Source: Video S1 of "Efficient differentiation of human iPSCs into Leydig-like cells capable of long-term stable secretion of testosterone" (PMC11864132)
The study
The authors engineer human iPSCs (3AB4-NR5A1 line) to force expression of NR5A1, a regulator of Leydig cell differentiation, and test a protocol for turning them into testosterone-secreting Leydig-like cells. Cells first spend six days in 400 µm microwells as small 3D aggregates (micro-embryoid bodies, micro-EBs), with CHIR99021, BMP4 and VEGF to favour mesoderm.

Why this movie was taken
It documents the step on day 6, when micro-EBs are moved to culture-treated dishes in serum medium with 8-Br-cAMP and forskolin. An earlier protocol kept the aggregates in 3D. The movie is described with the doxycycline-inducible (Tet-On) version, though its caption does not name the version. Single panel, phase-contrast time-lapse in grey; no fluorescent marker is shown. Images were captured every 5 min; no clock is printed, the total duration is not stated, and frames may be repeated in the file. Scale bar 200 µm.

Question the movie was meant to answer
How do the micro-EBs and their cells behave after transfer to an adherent dish?

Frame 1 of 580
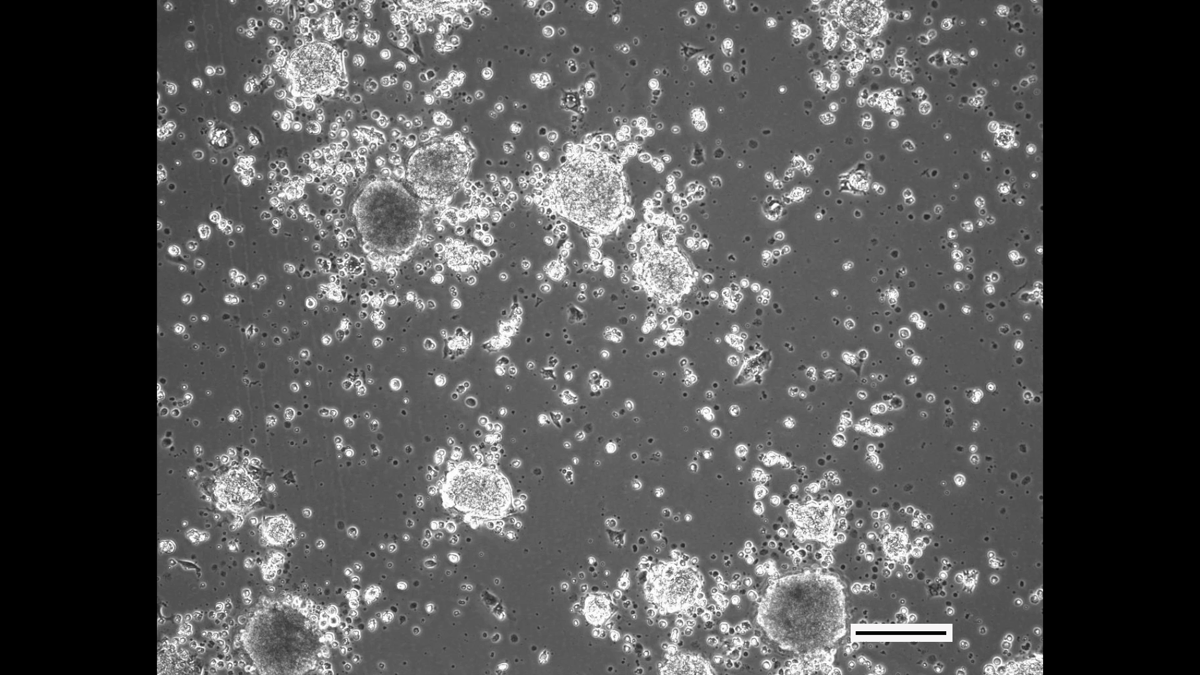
These micro-EBs are balls of mesoderm-primed human iPSC derivatives, held together by cell–cell adhesion during six days in microwells. In the testis, LH raises cAMP in Leydig cells, and the kinases and transcription factors this activates switch on steroidogenic genes (PMC9655519); NR5A1 is one of the key regulators. Here forskolin (activating adenylyl cyclase) and 8-Br-cAMP stand in for LH, while the transgene supplies NR5A1. The new variable is the adherent dish: serum attachment proteins such as fibronectin and vitronectin should let integrins grip the plastic, setting cell–substrate adhesion against the cohesion of the aggregate. The movie tests which wins. Phase contrast shows shape and movement, not NR5A1 or testosterone.

At the start, cohesion still dominates. Three aggregates, roughly 155–190 µm across, remain compact and rounded, with dark cores where many cell layers block light. Several others are paler, and the longest of these (about 215 µm) covers at least as much plastic, so they are probably thinner or already flattening rather than simply smaller. Attachment has probably just begun: a few angular, flattened cells fringe some aggregates, and isolated spiky cells lie on the dish between them. Most single cells are still round and refractile, so they are unspread or loosely attached; some may be dying, alongside small debris. They were probably shed during culture or transfer, though one frame cannot separate viable from dying cells. Most of the plastic is still free for cells to colonise.

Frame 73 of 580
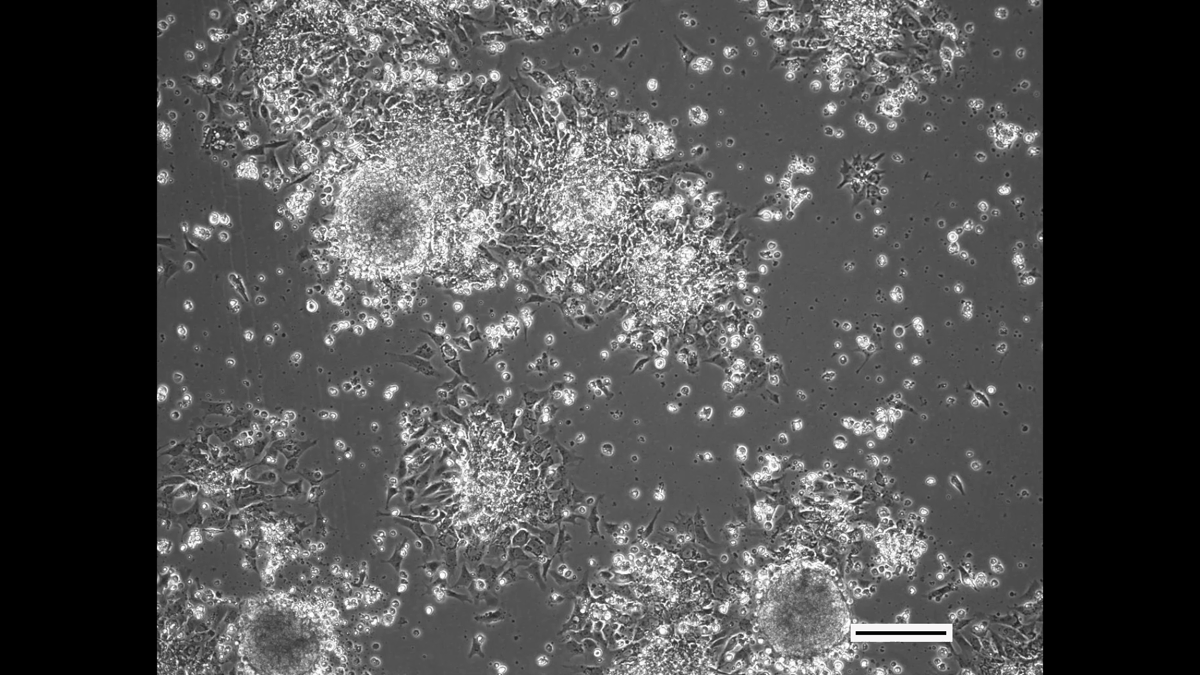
Substrate adhesion is now winning over aggregate cohesion in most micro-EBs. The paler, apparently thinner ones collapse from balls into low mounds while their cells crawl outward as a skirt of flat, elongated, largely radial cells, about 100 µm wide on the open side of the central colony. Attachment comes first: the rims roughen with little outgrowth, then the skirts widen until neighbouring aggregates merge into a continuous patch. Each recorded image is shown four times in the file, so this interval holds only 18 steps: 1.5 h if the steps are the stated 5 min apart, or about 6 h if 5 min refers to each file frame. Either is too short for division to explain much of the spread, so cells are mainly being redistributed from 3D to 2D. Integrin adhesions and actin-driven protrusion probably pull the edge outward, with contact inhibition of locomotion steering cells into free space; their spindly shape fits a mesenchymal, mesoderm-like state.

The dark-cored aggregates lag, still domed, although one pale aggregate of similar or greater width has already flattened. Thickness, with many cell layers above a small contact area, therefore probably matters more than width. The upper one has begun to yield, its core paler and its border blurred. On the open plastic some isolated cells have flattened into spindle or angular shapes, so part of the shed fraction is viable, while many others stay round.

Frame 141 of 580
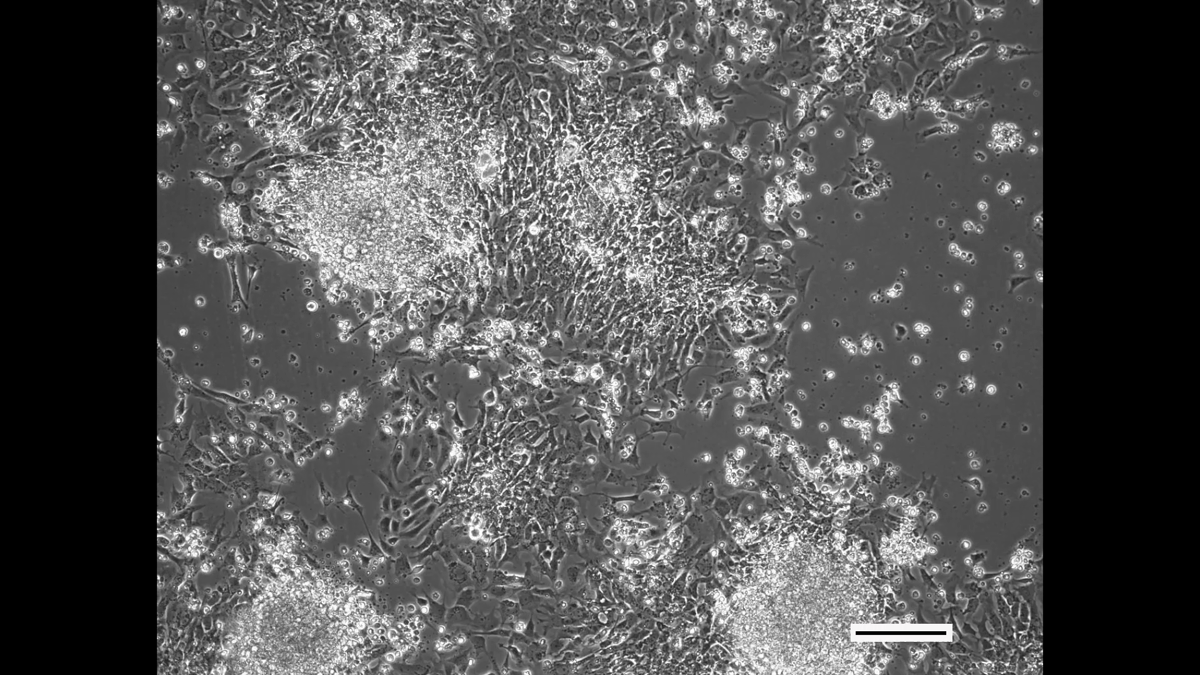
The dark-cored, thickest micro-EBs now give way too, so their many layers delayed spreading rather than preventing it. The upper one slumps first, bulging to one side, and the two lower ones follow. Their dark cores brighten as the cell stack thins, and the lower right one widens from about 200 to over 300 µm. This takes 17 recorded images, under 6 h even on the longer reading of the interval, so flattening explains it better than growth. They spread as packed, granular masses, as if cells slide down from upper layers while still adhering to neighbours, much like a droplet wetting a surface; breast cancer spheroids can spread by such active wetting when they become more fluid (PMC12442610).

The other micro-EBs have lost most of their individual outlines. Their skirts meet, nearly closing the gap between the upper patch and the colony below, and cells pack into parallel streams, probably aligned by crowding and mutual contact; bare plastic falls from roughly 29% to 17% of the field. Ahead of the fronts a few isolated cells are well-spread spindles, but many stay round, so the shed cells are a mixed population with a poorly attached fraction. Spreading shows adhesion and motility, not yet Leydig identity.

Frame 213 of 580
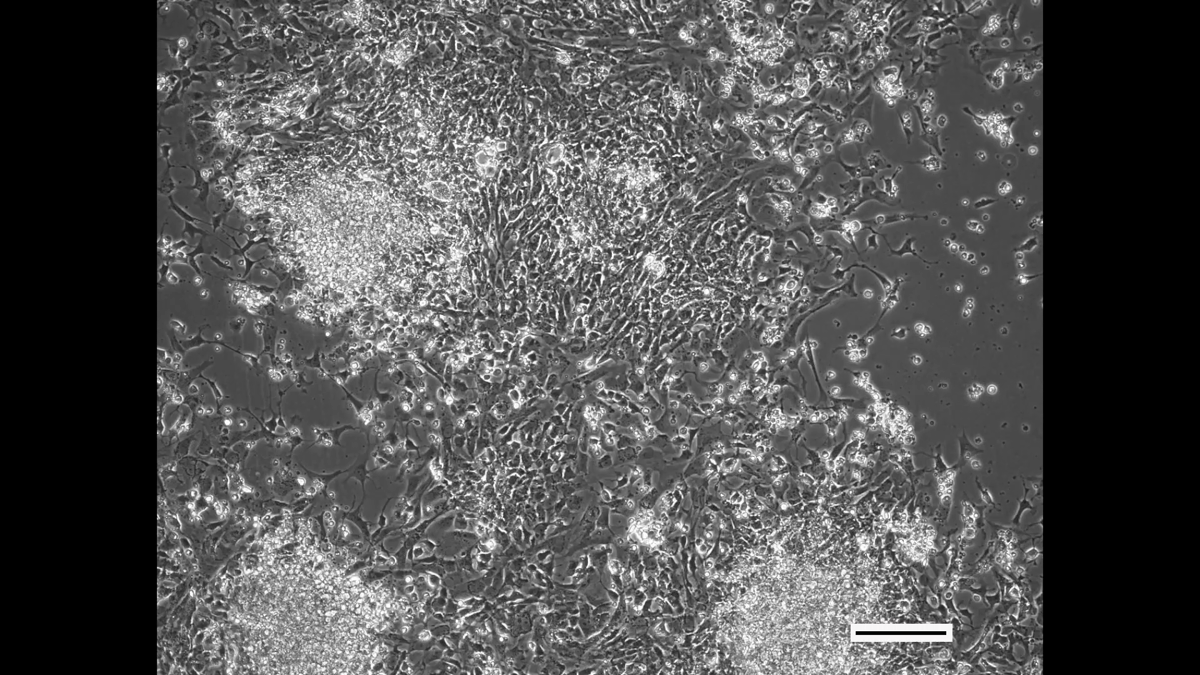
The colonies are knitting into one network, because cells at their edges are now leaving the packed fronts and crossing the remaining gaps. In the left-hand gap, spindly cells in parallel streams give way to loosely connected, branched cells. Their long, thin processes touch across the space and frame curved, cell-free windows, which suggests they are under tension. The processes are short-lived, appearing or retracting between successive images, so the cells are probing as much as holding on. Low density alone can produce this form, but in prostate cancer cells raised cAMP drives neurite-like branching through PKA phosphorylation of RhoA (PMC3510439), so the forskolin and 8-Br-cAMP may contribute. No untreated control is shown.

The central colony has lost its outline and joined the upper patch. The right-hand front also moves, gaining several tens of micrometres on average behind scattered elongated leaders, so closing of the left-hand gap is not a special case. The large micro-EBs still border spreading cells, but their dense centres change little, so thinning of the thick layers has slowed.

Some bright clumps on open plastic grow spikes and anchor, so late attachment adds cells to the layer, although many single cells stay round.

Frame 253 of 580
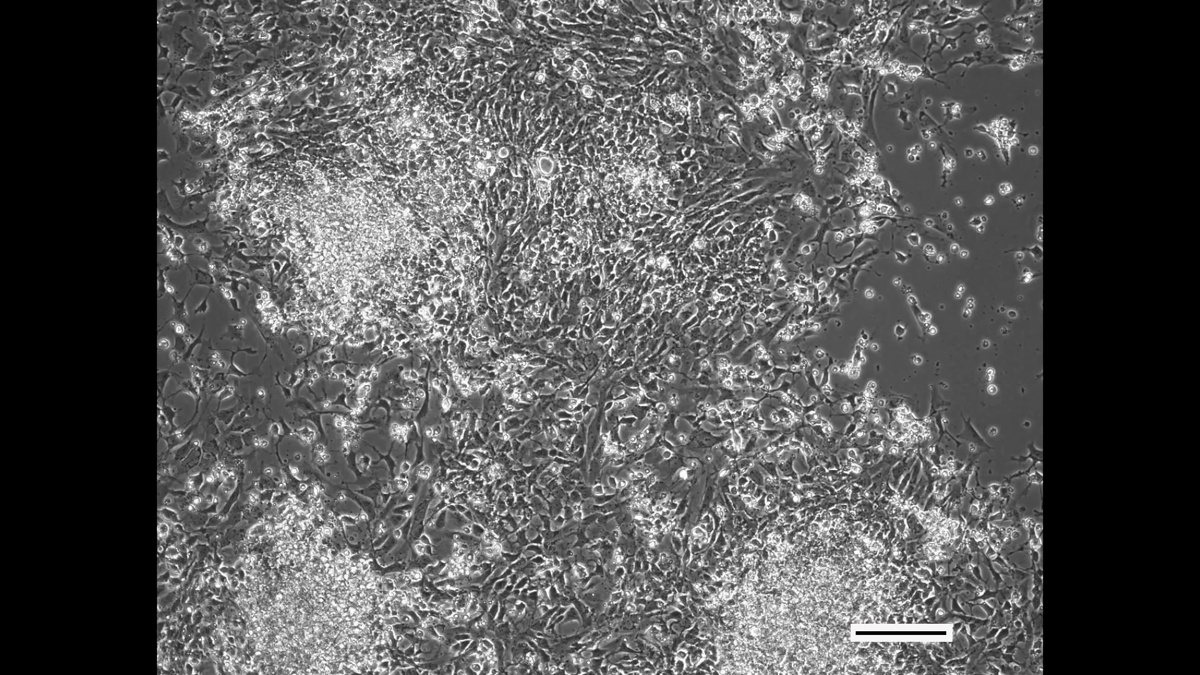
Cells arriving from both sides are closing the left-hand gap. Branched cells divide its windows with thin processes, then more bodies follow until only small openings remain; bare plastic there falls from about 16% to 7% within ten recorded images. Beside the lower-left micro-EB, where cells have become denser, they now lie as parallel spindles, while sparser neighbours in the same medium stay branched. Local space and contact therefore seem to govern form strongly, which weakens cAMP as the sole cause of branching without excluding a contribution.

The cells are also dividing. In the layer around the former central colony, flat cells round up into bright rings and appear as two daughters within one or two images. That also dates the movie: mitosis lasts about 50 min in HeLa cells (PMC3180452), so images only 5 min apart would make these divisions implausibly quick. A spacing near 20 min fits better and equals 5 min per file frame, putting this moment at about 21 h rather than 5 h.

At the right-hand front, cells mostly fill in behind the earlier leaders. Elongated cells fan toward the open plastic, suggesting that a free edge polarises those behind it.

The large micro-EBs keep granular, multilayered centres, but the upper one's compact area has shrunk a little and its border frays, so cells probably still leave it slowly. A bright clump between the lower two loosens in place into a dimmer granular patch, so it is breaking up or spreading rather than detaching.

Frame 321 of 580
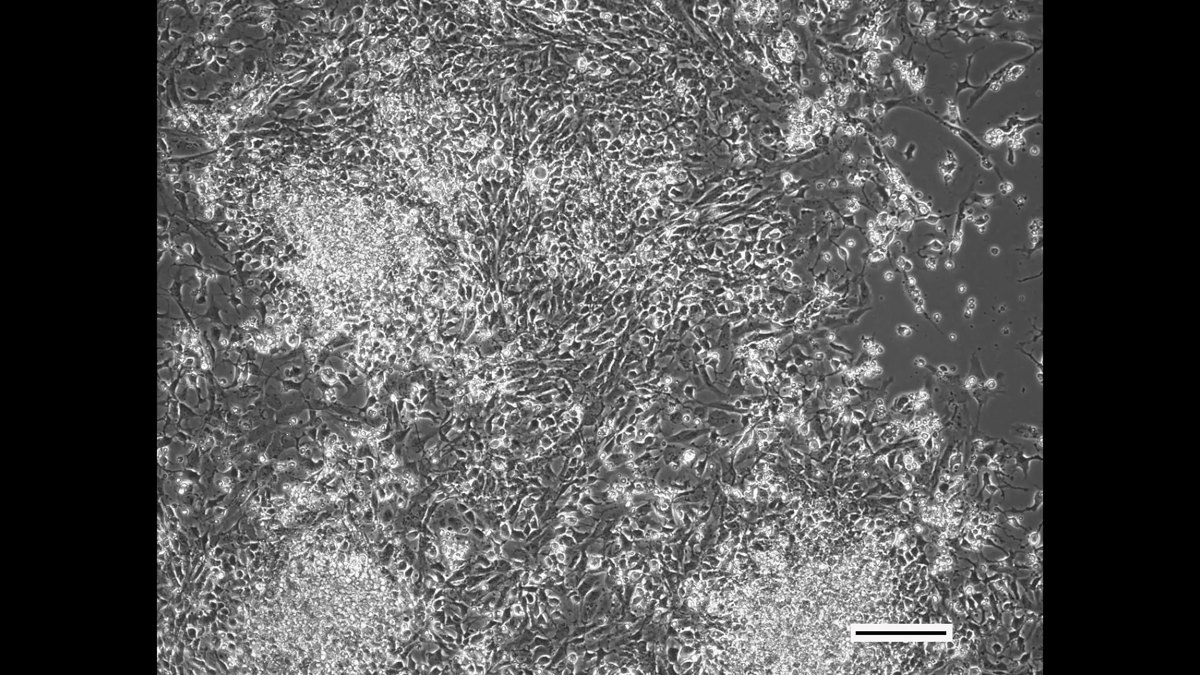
The network is now consolidating into a nearly continuous layer, and the dense micro-EB remnants are still giving up cells. In the left-hand gap, flat and branched cells have covered most of the remaining plastic, leaving about 1% bare. The cap of the lower-left micro-EB becomes separated from its main mass as thinner cell layers open between them, leaving a granular island. This suggests that outward traction can split a thick aggregate where cohesion is weakest, rather than only peeling off single cells. The upper micro-EB's compact centre shrinks further and its border frays, still gradually.

The right-hand front advances modestly and unevenly, about 30 µm on average. Loose strings of cells sit ahead of it, and long spindle cells now bridge toward isolated clumps near the upper corner, perhaps using them as anchorage.

This is roughly 27 h from the start on the clock that the divisions suggest, or under 7 h at a strict 5 min per recorded image. Proliferation may now add to migration: a spindle cell behind the right-hand front rounds into a bright ring as if entering mitosis. Rounding alone is not enough, though. A cell in the left-hand gap rounds up and then flattens again without producing a visible pair, so the many other bright round cells could still be dividing, dying or loosely attached.

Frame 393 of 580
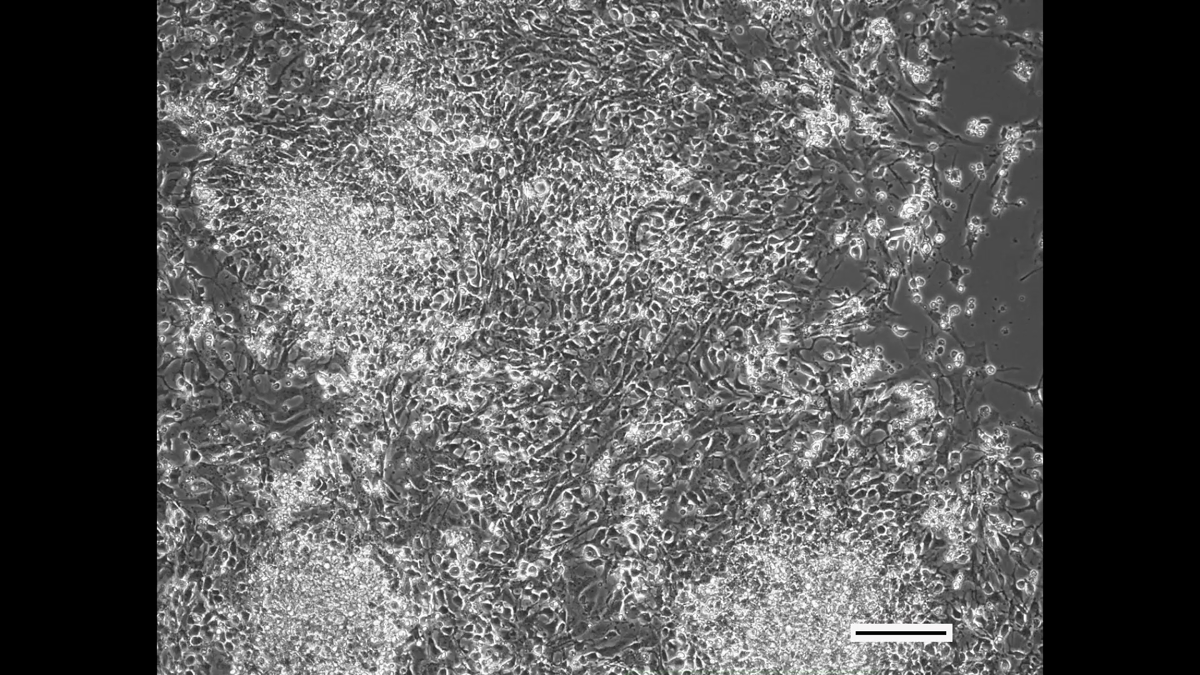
The layer fills and evens out in this interval while its free edge advances slowly. The bay in the right-hand front narrows to a pocket as spindle cells enter from its left and lower sides, moving the edge only about 20 µm on average in 18 recorded images (about 6 h on the division-based clock, 1.5 h at 5 min per image). Bright clumps that stood at the border become embedded as cells spread around them. Behind the front, cells pack closely, some as short polygons rather than long spindles, as expected when crowding limits elongation and movement. Cells there also divide: a flattened cell in the packed region rounds into a bright ring, splits into two daughters, and both flatten back into the layer within about three images. Mitosis therefore adds cells to the crowding, though how much cannot be counted from single examples.

The upper micro-EB loses more of its compact centre, and distinct cells become visible around it, so it still feeds the layer. The lower two change little, probably because deeper cells remain cohesive or lack free substrate nearby.

The spindle bridge toward the upper-corner clumps is remodelled but not lost. The cells shift and thin, and by the end one still reaches the clumps with a long process, so the contact lasts while its cells rearrange.

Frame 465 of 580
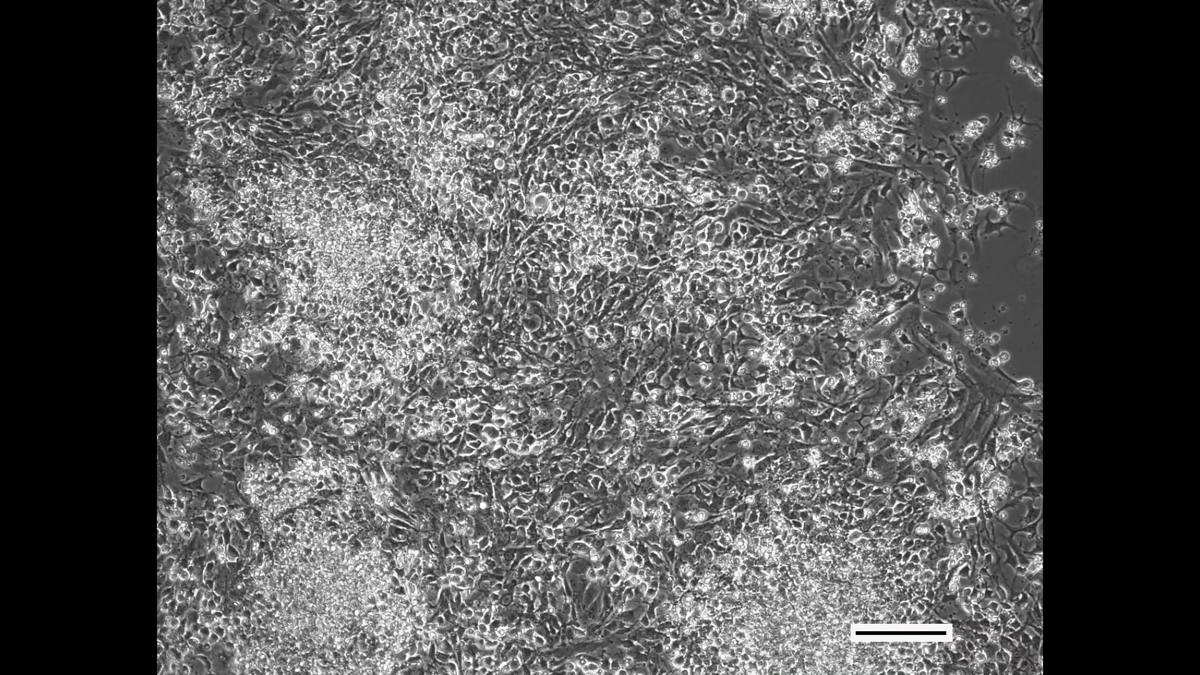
The free edge becomes a little more active again, as spindle cells fill the remaining pocket in the right-hand front and broad, flat cells then fan out below it. They carry the edge roughly 100 µm forward in places over 18 recorded images, about 6 h on the division-based clock. Their thin, low-contrast bodies suggest strong substrate adhesion and tension borne by actin bundles, though phase contrast cannot show the filaments. Crowding behind probably supplies cells, while open plastic lets them flatten. Division contributes directly at this edge: a cell on the sparse upper part of the front rounds up, splits, and its two daughters spread onto the plastic as branched cells.

Form still follows local space, with packed polygons inside and spread cells at the edge, but a branched cell ahead of the front reaches a long process toward it and stays branched. Flat and branched cells sharing one medium could also be different cell types.

The upper micro-EB's centre grows more diffuse, and the lower-right one's border loosens into recognisable cells. The lower-left mass stays dense, so dispersal remains incomplete.

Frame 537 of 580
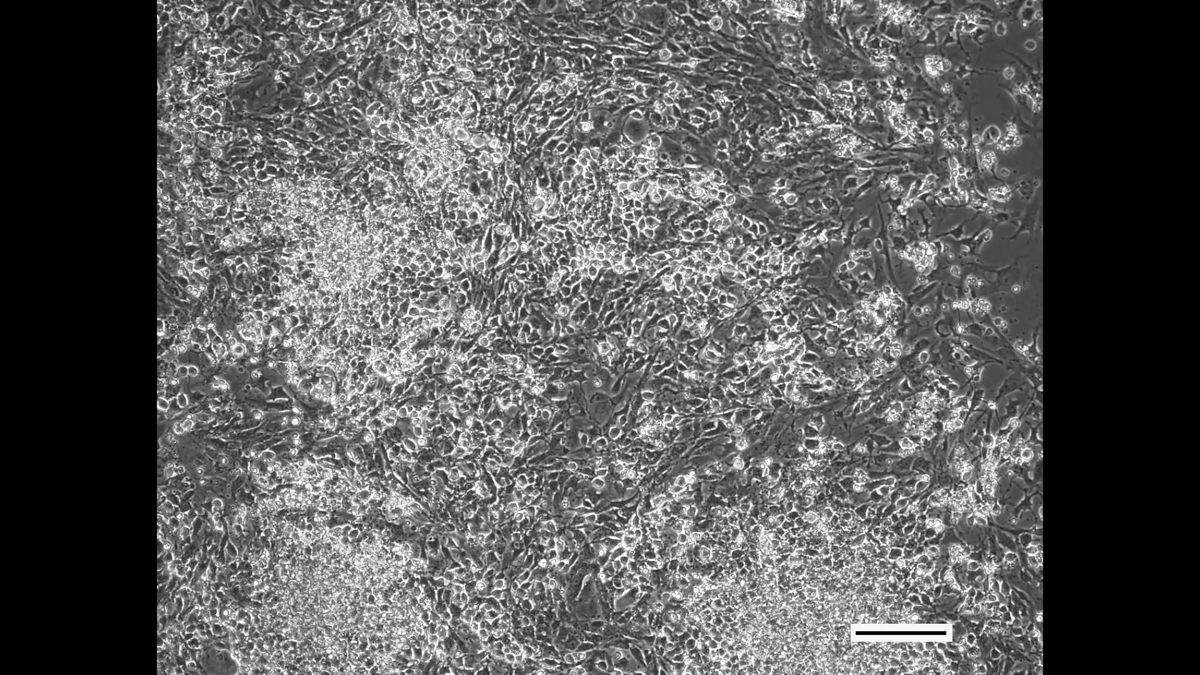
The cells keep adding to a continuous layer while sorting into different local forms, so local density still seems to set shape. At the right-hand front, broad, thin cells spread around the scattered leaders, narrowing the remaining plastic by several tens of micrometres in 18 recorded images, about 6 h on the division-based clock; bare area in that region halves, from about 10% to 5%. The fan of flat cells below the old pocket is joined by more cells until it no longer forms a distinct edge. Several cells at and just behind this front round up and split into pairs, so proliferation as well as migration fills the space.

Behind the front, the central cells form a clearer cobblestone patch of short polygons with bright outlines, beside streams of spindles. Crowding probably shortens them, but a second cell type remains possible, and shape cannot show steroidogenic identity.

The refractile clumps near the front shift and some become more compact, without being absorbed. They are probably poorly attached or dying cells carried by the moving layer.

The upper micro-EB's centre thins further, and the lower-right border loosens into polygonal cells. The lower-left mass barely changes, so its interior cohesion still resists dispersal.

